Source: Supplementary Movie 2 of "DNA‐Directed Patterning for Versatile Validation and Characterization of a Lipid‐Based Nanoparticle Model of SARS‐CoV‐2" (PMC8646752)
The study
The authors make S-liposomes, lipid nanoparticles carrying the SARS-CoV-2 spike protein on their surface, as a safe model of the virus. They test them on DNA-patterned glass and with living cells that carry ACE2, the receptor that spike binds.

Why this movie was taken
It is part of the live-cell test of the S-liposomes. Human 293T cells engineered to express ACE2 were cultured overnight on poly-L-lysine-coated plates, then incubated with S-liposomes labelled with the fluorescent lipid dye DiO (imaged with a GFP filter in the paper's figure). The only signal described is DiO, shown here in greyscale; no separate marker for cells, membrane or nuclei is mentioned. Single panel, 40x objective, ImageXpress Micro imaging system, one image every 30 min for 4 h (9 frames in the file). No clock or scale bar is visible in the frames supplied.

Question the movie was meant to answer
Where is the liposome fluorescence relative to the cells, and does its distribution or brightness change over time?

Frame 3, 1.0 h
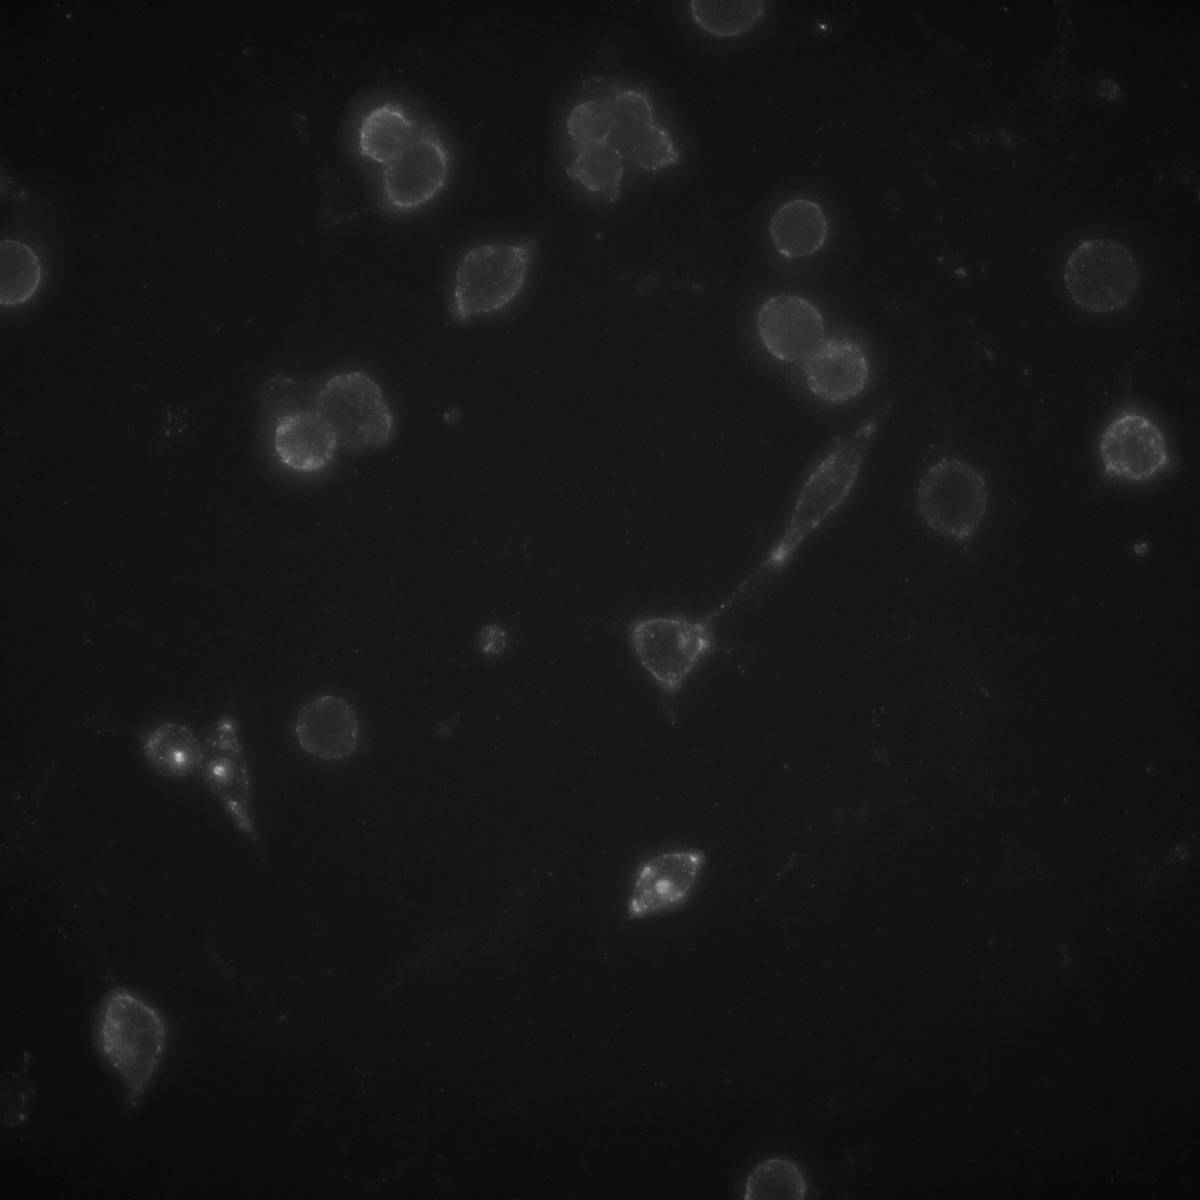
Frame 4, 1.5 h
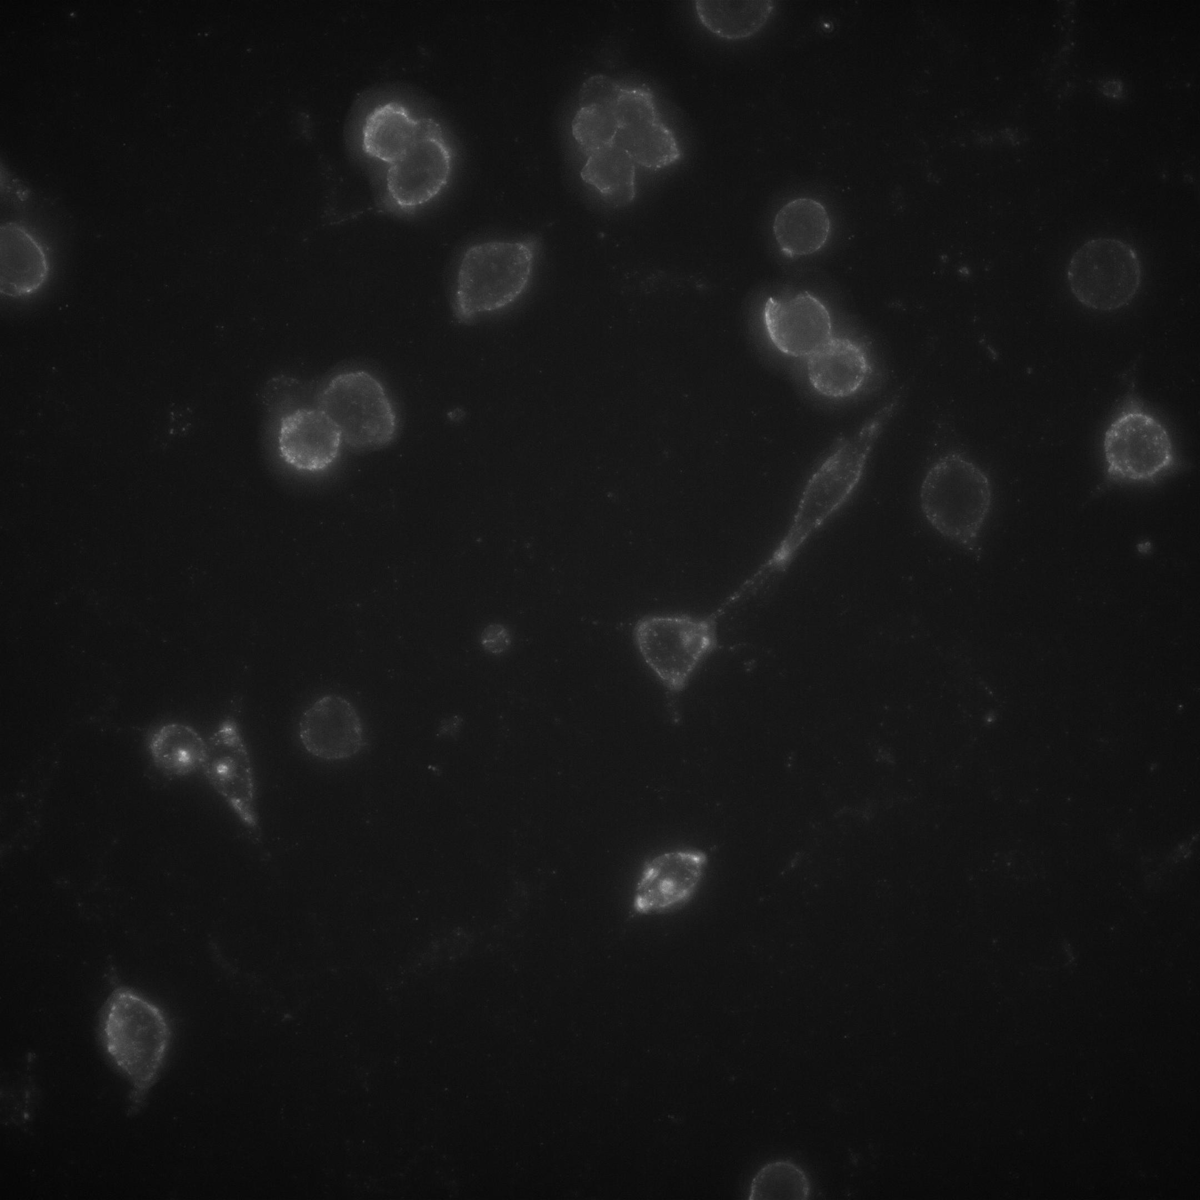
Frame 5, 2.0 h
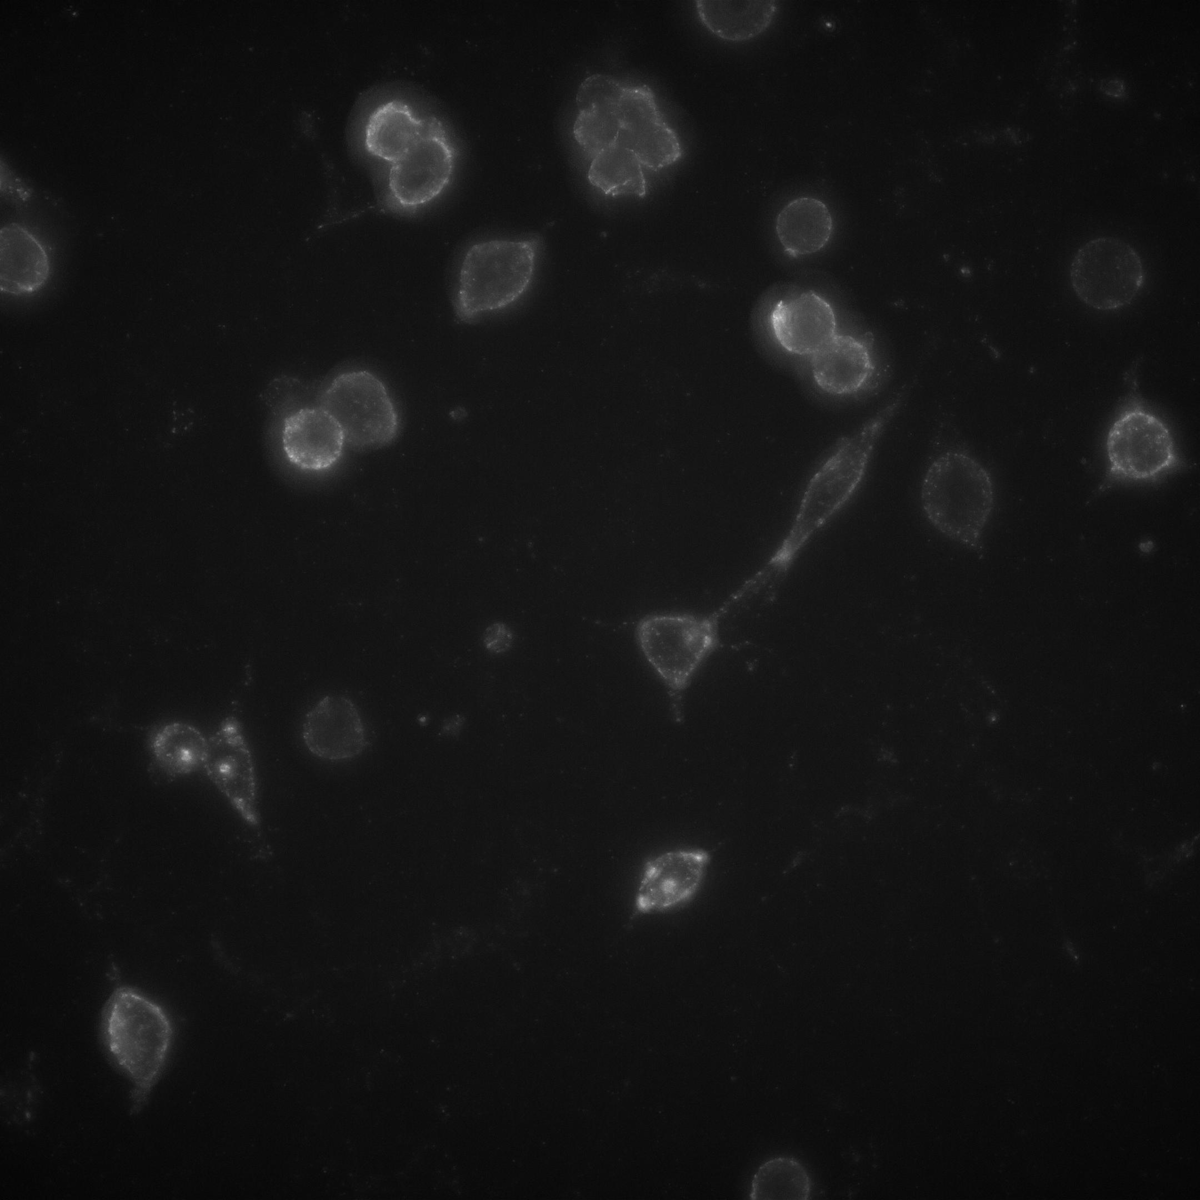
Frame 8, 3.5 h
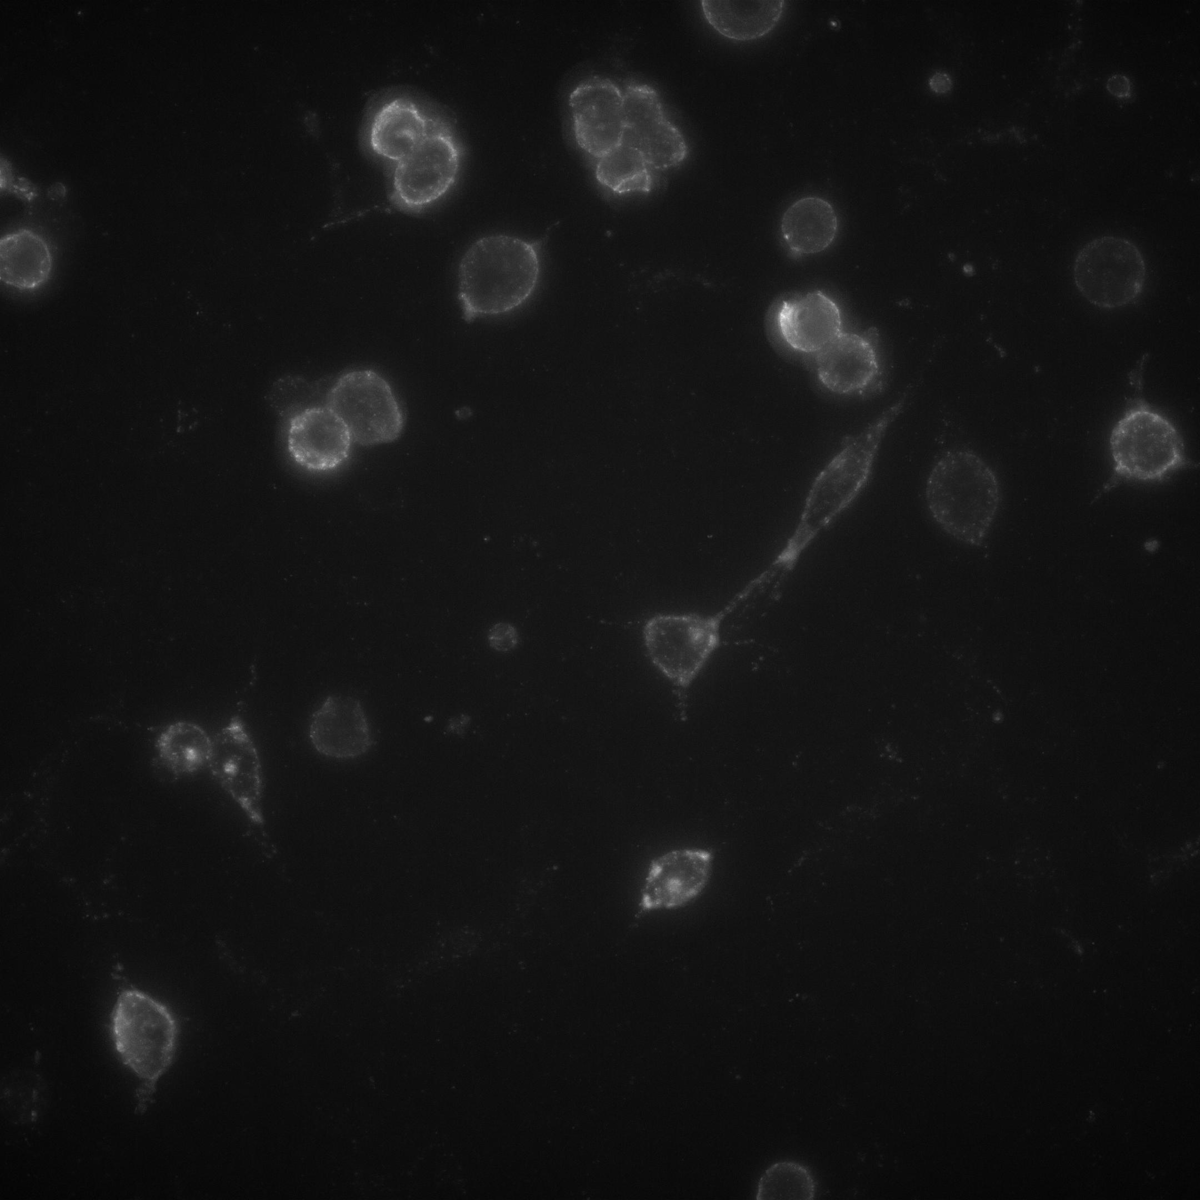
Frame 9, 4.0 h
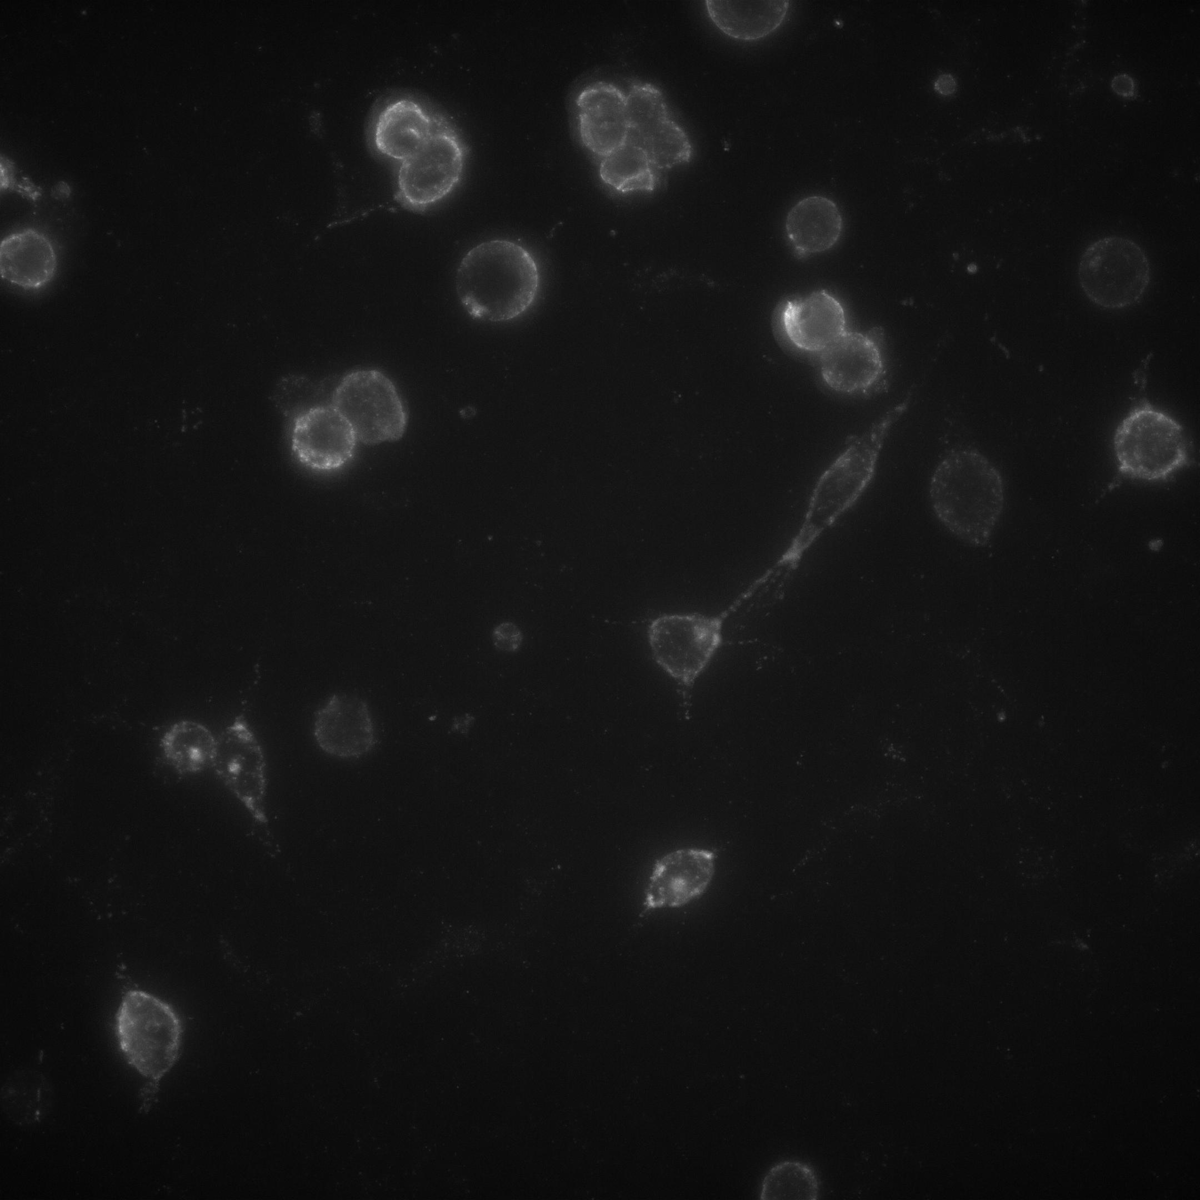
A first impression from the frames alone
DiO lipid gathers into a persistent one-sided cap on one cell. Seen: the cell's rim is fairly even at 1.0 h. At 1.5 h a bright crescent with a sharp free tip appears on one side, with a dim halo beyond it. It becomes a broad patch by 2.0 h and is still there at 4.0 h, while its touching neighbour shows nothing similar. Earlier notes found the cell's total signal rose little as the patch grew, which favours gathering of existing lipid over new binding. Established knowledge: single ruffles usually last minutes, and crosslinked surface proteins can be drawn into caps by cortical actin. Inference: multivalent S-liposomes may have crosslinked ACE2 and been capped; a stable fold, a large bleb or a turned cell would also fit.

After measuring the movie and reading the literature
Bright one-sided patch as a cell changes shape
One round cell coated with virus-like fat particles gained a lasting bright patch on one side while its surface caved in next to it, which looks more like a fold or a change of view than a deliberate gathering of particles.

The cause of this patch cannot be tested here. There is one dye, one plane, one frame per half hour and no spike-free movie. The event was seen by eye in 1 of 18 segmented objects, and in 0 of 1 other movie fine enough to look.

What is seen: one of two touching round cells has a fairly even rim at 1.0 h. At 1.5 h a crescent with a sharp tip lies on its outer flank and stays to 4.0 h. Its peak goes from 45 to 110 in one interval and settles at 150-159; the opposite flank goes from 49 to 72 and settles near 100. Nothing is saturated.

The earlier note that the total rose little is wrong at the step. The non-contact part of the cell gained 58%, all objects 33%, and the opposite flank 40%. No visible sector lost signal, as simple gathering would predict. Continued binding or hidden membrane could mask a loss, so capping is unsupported rather than excluded.

The first reader missed a change of shape. The upper-left edge caves in beside the crescent, from 34 to 27 pixels in one sector during the step. In the next sector it goes from 36 to 33 and then to 25 pixels, so much of the dent follows the crescent by a frame. Streaks cross the crescent. I infer that a coated bulge retracted and folded onto the flank, at about 50%. The excess 58% gain counts against a fold alone and favours the main rival, about 30%: a cell tilting, or bright membrane entering focus. One halo measure narrowed across the step. The spot count did not change, but it is a weak test.

Movie 3 has 2 cells, of about 20 objects, with blebs whose rims are a quarter to a third as bright as the body. They show that shape change can accompany an uneven coat, but neither repeats this dent. My automated asymmetry scan picked the cell contact instead of the cap and is withdrawn.

In the passages, Figure 3 and Figure S4 examined, the paper reports membrane and internal signal and population intensity, not caps. The nearest paper opened shows antibody-induced caps on epithelial cells; bleb-retraction models predict membrane wrinkles. What is left as new is a single example with no shown mechanism, so I score it low.

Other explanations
1. Tilt, rolling, overlap or focus change bringing bright membrane into view: about 30%. For: signal gain exceeds the field's; one halo measure (cell at right) already narrows across the step (34.5 to 29.5 px), and halos narrow later in some cells. Against: spot counts are stable at the step (insensitive to small z shifts); lasting notch and free tip. 2. True capping, S-liposomes crosslinking ACE2 and actin drawing it to one pole: about 10%. For: single lasting pole; antibody caps occur on epithelial cells. Against: no visible sector lost signal; the opposite flank rose 40% against the field's 33%; 1 cell only. Absence of depletion is not decisive, because ongoing binding or hidden membrane could mask it. 3. Injury or cortical collapse: about 10%, overlapping with the fold. For: rounded cells, 2 blebbing cells in Movie 3. No viability marker. Saturation: excluded as the cause.

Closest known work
Nearest: PMC1950497 (opened, passages), rim to patches to caps within 20 min on RSV-infected HEp-2 cells given antibody, rim again at 30 min, at least 100 cells scored. Same: a one-sided cap on an epithelial cell. Differs: antibody crosslinking of viral proteins; transient. PMC10081376 (opened, passages): spike and heparan sulfate cluster ACE2 at cell-cell contacts; ours is on the contact-free flank. PMC4632591 (opened, passages): a model in which membrane wrinkles as a bleb retracts when cortex shrinks faster; no liposomes, and ordinary blebs are far faster. PMC10722588 (opened, one passage): synthetic spike liposomes binding ACE2 bilayers; no capping in what was found. Left as new: only one example of a liposome-coated cell with a dent and a lasting adjacent patch; no new mechanism is shown.

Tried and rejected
Saturation and lateral jump: not the cause. Gross focus jump: not seen, but the test is weak and one halo measure moved at the step. Conserved gathering: not supported, not excluded. Per-cell asymmetry scan: FAILED its positive control. For the capped cell its brightest sector pointed at 29-45 deg, towards the neighbour, not at the cap (about 190 deg), and its score fell from 1.81 to 1.47 between 2.0 and 4.0 h; its scores and medians are withdrawn. Halo as a special bleb: other cells have halos, but of 8 tracks 3 narrowed late, 1 narrowed early and then failed, 1 widened before narrowing, and 3 stayed at the detector's 8-9 px floor throughout, so a common focus drift is only suggested.

